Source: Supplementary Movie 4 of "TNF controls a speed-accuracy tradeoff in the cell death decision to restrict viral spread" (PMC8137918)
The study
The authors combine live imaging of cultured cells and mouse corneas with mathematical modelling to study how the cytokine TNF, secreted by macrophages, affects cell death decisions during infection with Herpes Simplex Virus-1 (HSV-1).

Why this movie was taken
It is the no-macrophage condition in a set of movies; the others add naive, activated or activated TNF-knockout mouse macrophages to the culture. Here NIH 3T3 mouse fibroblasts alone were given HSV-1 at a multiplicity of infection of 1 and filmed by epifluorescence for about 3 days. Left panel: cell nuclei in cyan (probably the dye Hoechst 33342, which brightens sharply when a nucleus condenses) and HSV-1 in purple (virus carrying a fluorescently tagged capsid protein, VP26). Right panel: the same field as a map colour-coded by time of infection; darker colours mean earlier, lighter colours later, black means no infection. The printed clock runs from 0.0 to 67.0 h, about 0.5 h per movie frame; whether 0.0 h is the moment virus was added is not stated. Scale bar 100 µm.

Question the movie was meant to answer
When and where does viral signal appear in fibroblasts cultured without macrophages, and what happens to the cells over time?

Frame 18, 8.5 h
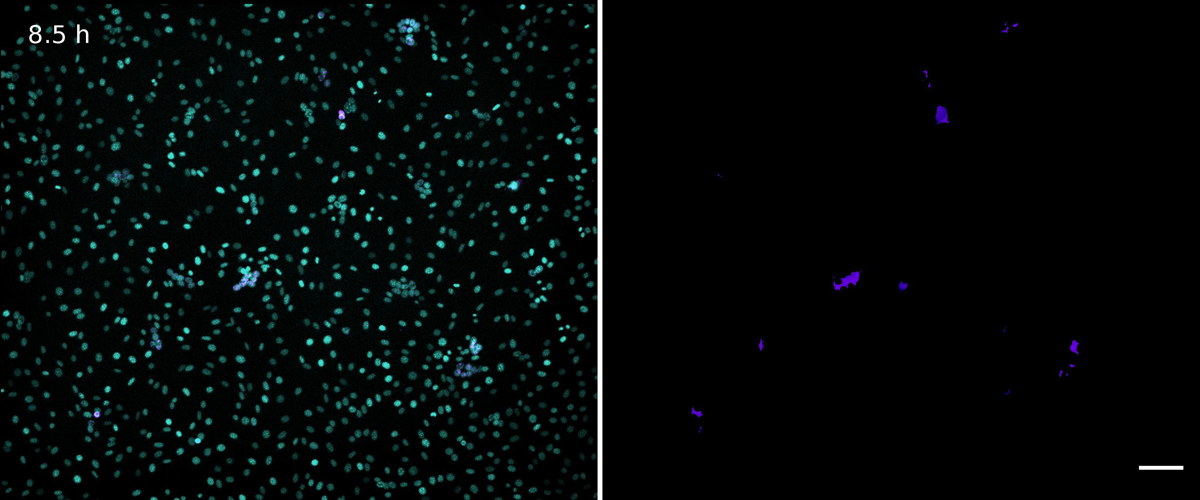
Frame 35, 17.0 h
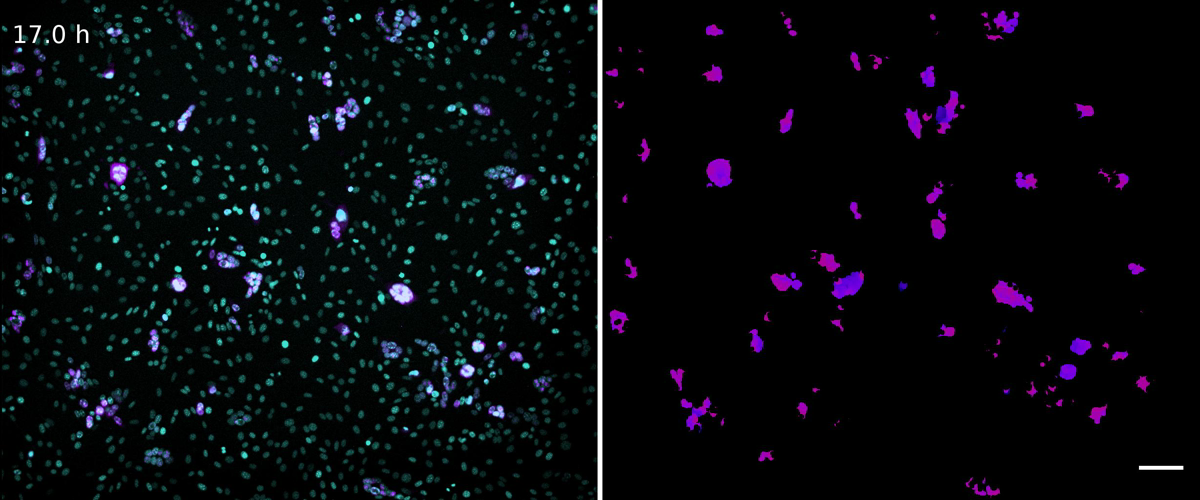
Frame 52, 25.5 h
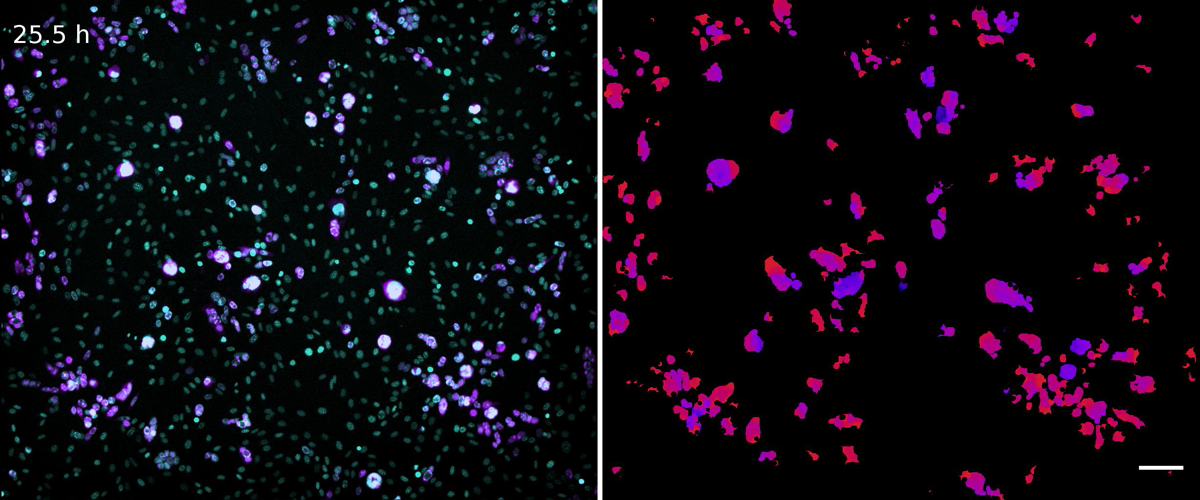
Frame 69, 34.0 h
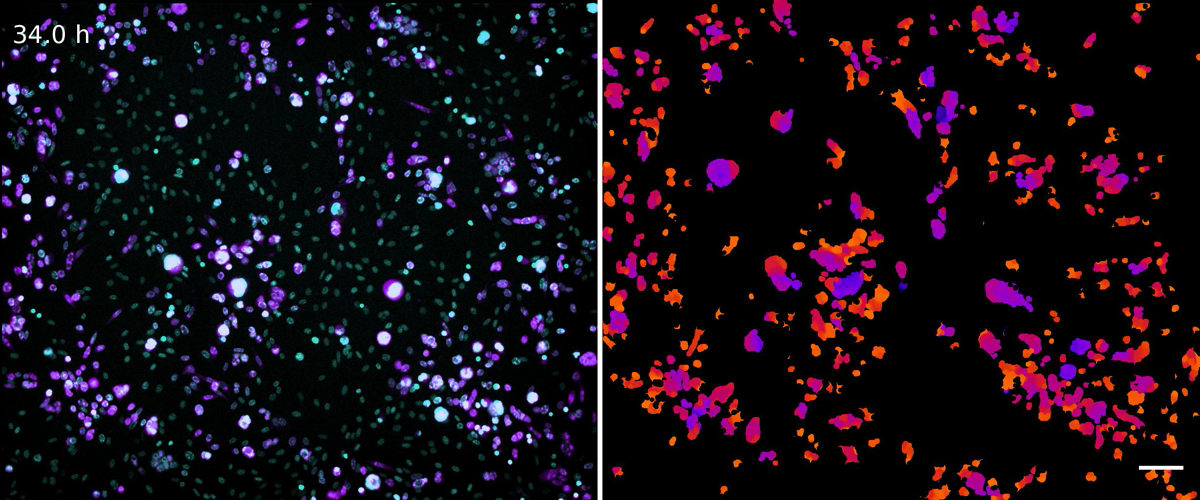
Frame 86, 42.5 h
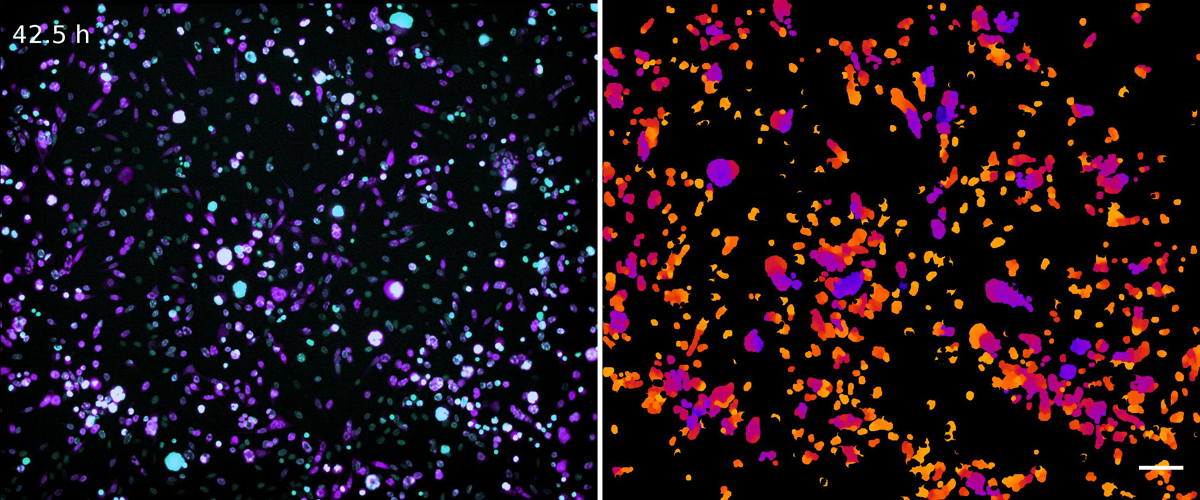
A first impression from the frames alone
Long-lived nuclear clusters with little VP26: fusion may be uncoupled from capsid expression and from collapse. Seen: the two lower-right foci contract by 13 h, yet a top cluster recognisable within the first hours stays open until about 39.5 h and an upper-right one until 48 to 49.5 h. The top and lower-left clusters then collapse into masses rich in DNA dye but poor in VP26, and the lower-left one had shown little VP26 before collapse. Inference: the virus may fuse cells and then stall before abundant late protein, or uninfected nuclei drawn into a syncytium may dilute or resist the infection. Syncytium lifetime, tens of hours against under ten, may depend on the rate of late expression. Known: HSV-1 fusion needs surface glycoproteins, not capsid protein, so such a state is possible. Alternatives: leakage before collapse, a non-fluorescent viral variant, or crowded unfused cells.

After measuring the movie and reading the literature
Some virus-infected cell clusters persist a day longer
In one field of mouse fibroblasts infected with herpes simplex virus, most clusters of infected nuclei collapsed within about seven hours of the first visible capsid protein while 3 of 20 lasted a day or more before collapsing, and how much capsid protein a cluster made early did not significantly predict how long it lasted.

HSV-1 can merge infected cells with their neighbours. In this macrophage-free fibroblast field, nuclei gather into rings and rows that are probably syncytia, though no membrane was labelled, so fusion is inferred. The first reader noticed that some stay open for over a day and proposed that they make little late protein.

The long life is real: 3 of 3 named clusters lasted 23.5-32 h from first measurable VP26 to condensation, against a median of 7 h for the 20 of 22 clusters with a contraction event. Each then collapsed as a unit within a few frames.

In 5 of 8 clusters checked, VP26 was at background while nuclei looked gathered; in the other 3 it was slightly raised but below threshold. Chance gathering was not tested. Fusion before capsid protein is expected, since fusion needs surface glycoproteins.

'Little VP26' holds clearly for 1 of 3. The lower-left cluster lay in the lowest 11-26% of infected nuclei and stayed flat for about 18 h; the other two were modestly below the median. In 2 of 3 the VP26-poor mass arises at collapse: dye doubles at once and VP26 drains over the following 6-12 h. The third keeps its VP26 for about ten hours.

The central idea, that slow late expression buys time, did not pass. VP26 five hours after onset did correlate with lifetime (rho -0.57, p 0.027, n 15), but by then the fastest clusters were already shrinking. Measures within three hours gave -0.30 to -0.37 (n 20, p 0.11-0.21), and -0.02 to -0.29 without the three clusters that prompted the idea. One low cluster collapsed in 6 h; one bright cluster lasted 18 h. All signs nevertheless agree with the idea, so a moderate effect stays possible.

A single random waiting time accounts for the tail (3-4 clusters expected beyond 23.5 h, 4 observed), but the observed median is shorter than it predicts (P 0.23, or 0.08 with a delay), so two kinds of cluster are not excluded.

Long-lived clusters also occur with naive (1 of 3 measured) and TNF-knockout macrophages (2 of 4), and 0 of 1 with activated macrophages.

The source passages searched do not mention syncytia. Its Fig. 3 shows broad single-cell infection-to-death times, and its review file concludes that death does not depend on viral load. Extending that to clusters is my inference. Late-expression variation is known, and tagged VP26 can aggregate.

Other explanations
1. Slow late expression prolongs life (first reader). For: lower-left has the lowest early VP26 and slope (2.3/h) and lasts 23.5 h; TNF-knockout cluster (483,397) is low and long-lived; all signs agree; +5 h test significant. Against: the +5 h window overlaps contraction of the fastest clusters; +2 h, per-DNA and slope tests are not significant; b375 and c245 go the other way; TNF-knockout (53,430) is long-lived with V 28-46. As a real moderate effect, about 0.22.
2. Two kinds of cluster, for another reason (size, cell cycle, location, virus input). For: median shorter than one exponential predicts. Size: rho 0.34, p 0.15; 0.14 without the three. Otherwise untested. About 0.2, not exclusive of 1.
3. Uninfected nuclei dilute or resist. For: lower-left has dim VP26-poor nuclei at its rim. Against: 75-100% of segmented nuclei are above threshold (few segments). About 0.15, lower-left only.
4. Stall before late protein. Against: VP26 detected in 3 of 3; a plateau exists in lower-left and partly in top. About 0.05.
5. Leakage before collapse. Against: VP26 is flat or rising until collapse in 3 of 3 apart from small dips, and falls afterwards. About 0.05.
6. Non-fluorescent variant. Against: 3 of 3 contain VP26. About 0.02.
7. Crowded unfused cells. Against: fixed neighbourhoods for a day and collapse as a unit in 3 of 3. No membrane label; about 0.1.
8. Focus or display scaling: can shift single V values, not lifetimes.

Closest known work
Nearest, opened: PMC8137918 (source). Same virus, cells and marker; exponential VP26-to-death latency and death said to be independent of load, for single cells segmented by nucleus. What is left as new: lifetimes of 22 nuclear clusters in one field and the failure of early VP26 to predict them significantly.
PMC6570482 (opened in passages): wide cell-to-cell variation and abortive HSV-1 infection in human fibroblasts; no fusion or cluster lifetime.
PMC12153267 (opened in passages): late-protein heterogeneity and a threshold for progeny; no syncytia or death timing.
PMC3432071 (opened in passages): tagged VP26, including a KOS construct, can aggregate in nuclei, so foci are an imperfect gauge of late expression.
PMC13556964 (opened in passages): review of syncytium-forming HSV-1; fusion is well known. PMC6931088, PMC10892784, PMC12499918: abstracts only.

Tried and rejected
VP26 at +5 h vs lifetime, rho -0.57, p 0.027, n 15: set aside because clusters condensing in 3.5-5 h are measured while shrinking; this was decided after seeing the result, and the replacement tests were not significant. In a check the slope over 4 h gave rho -0.46, p 0.08; V+3 h -0.28, p 0.31; V before collapse -0.15, p 0.59. Onset time (rho 0.06) and cluster size (0.34, p 0.15) did not predict lifetime either. Automatic detection missed seven clusters, of which e15 stayed censored and six were timed by eye, and set m115 late (frame 46 vs 34). Tracks of upper-right, ring350 and r270 jumped and were re-anchored by hand. Cluster choice was not blind and favoured clusters visible at 15 and 22.5 h. Nuclei per cluster could not be counted reliably. My first report gave about 15 h for the large naive-macrophage cluster's class without counts; the large one lasted about 12 h.

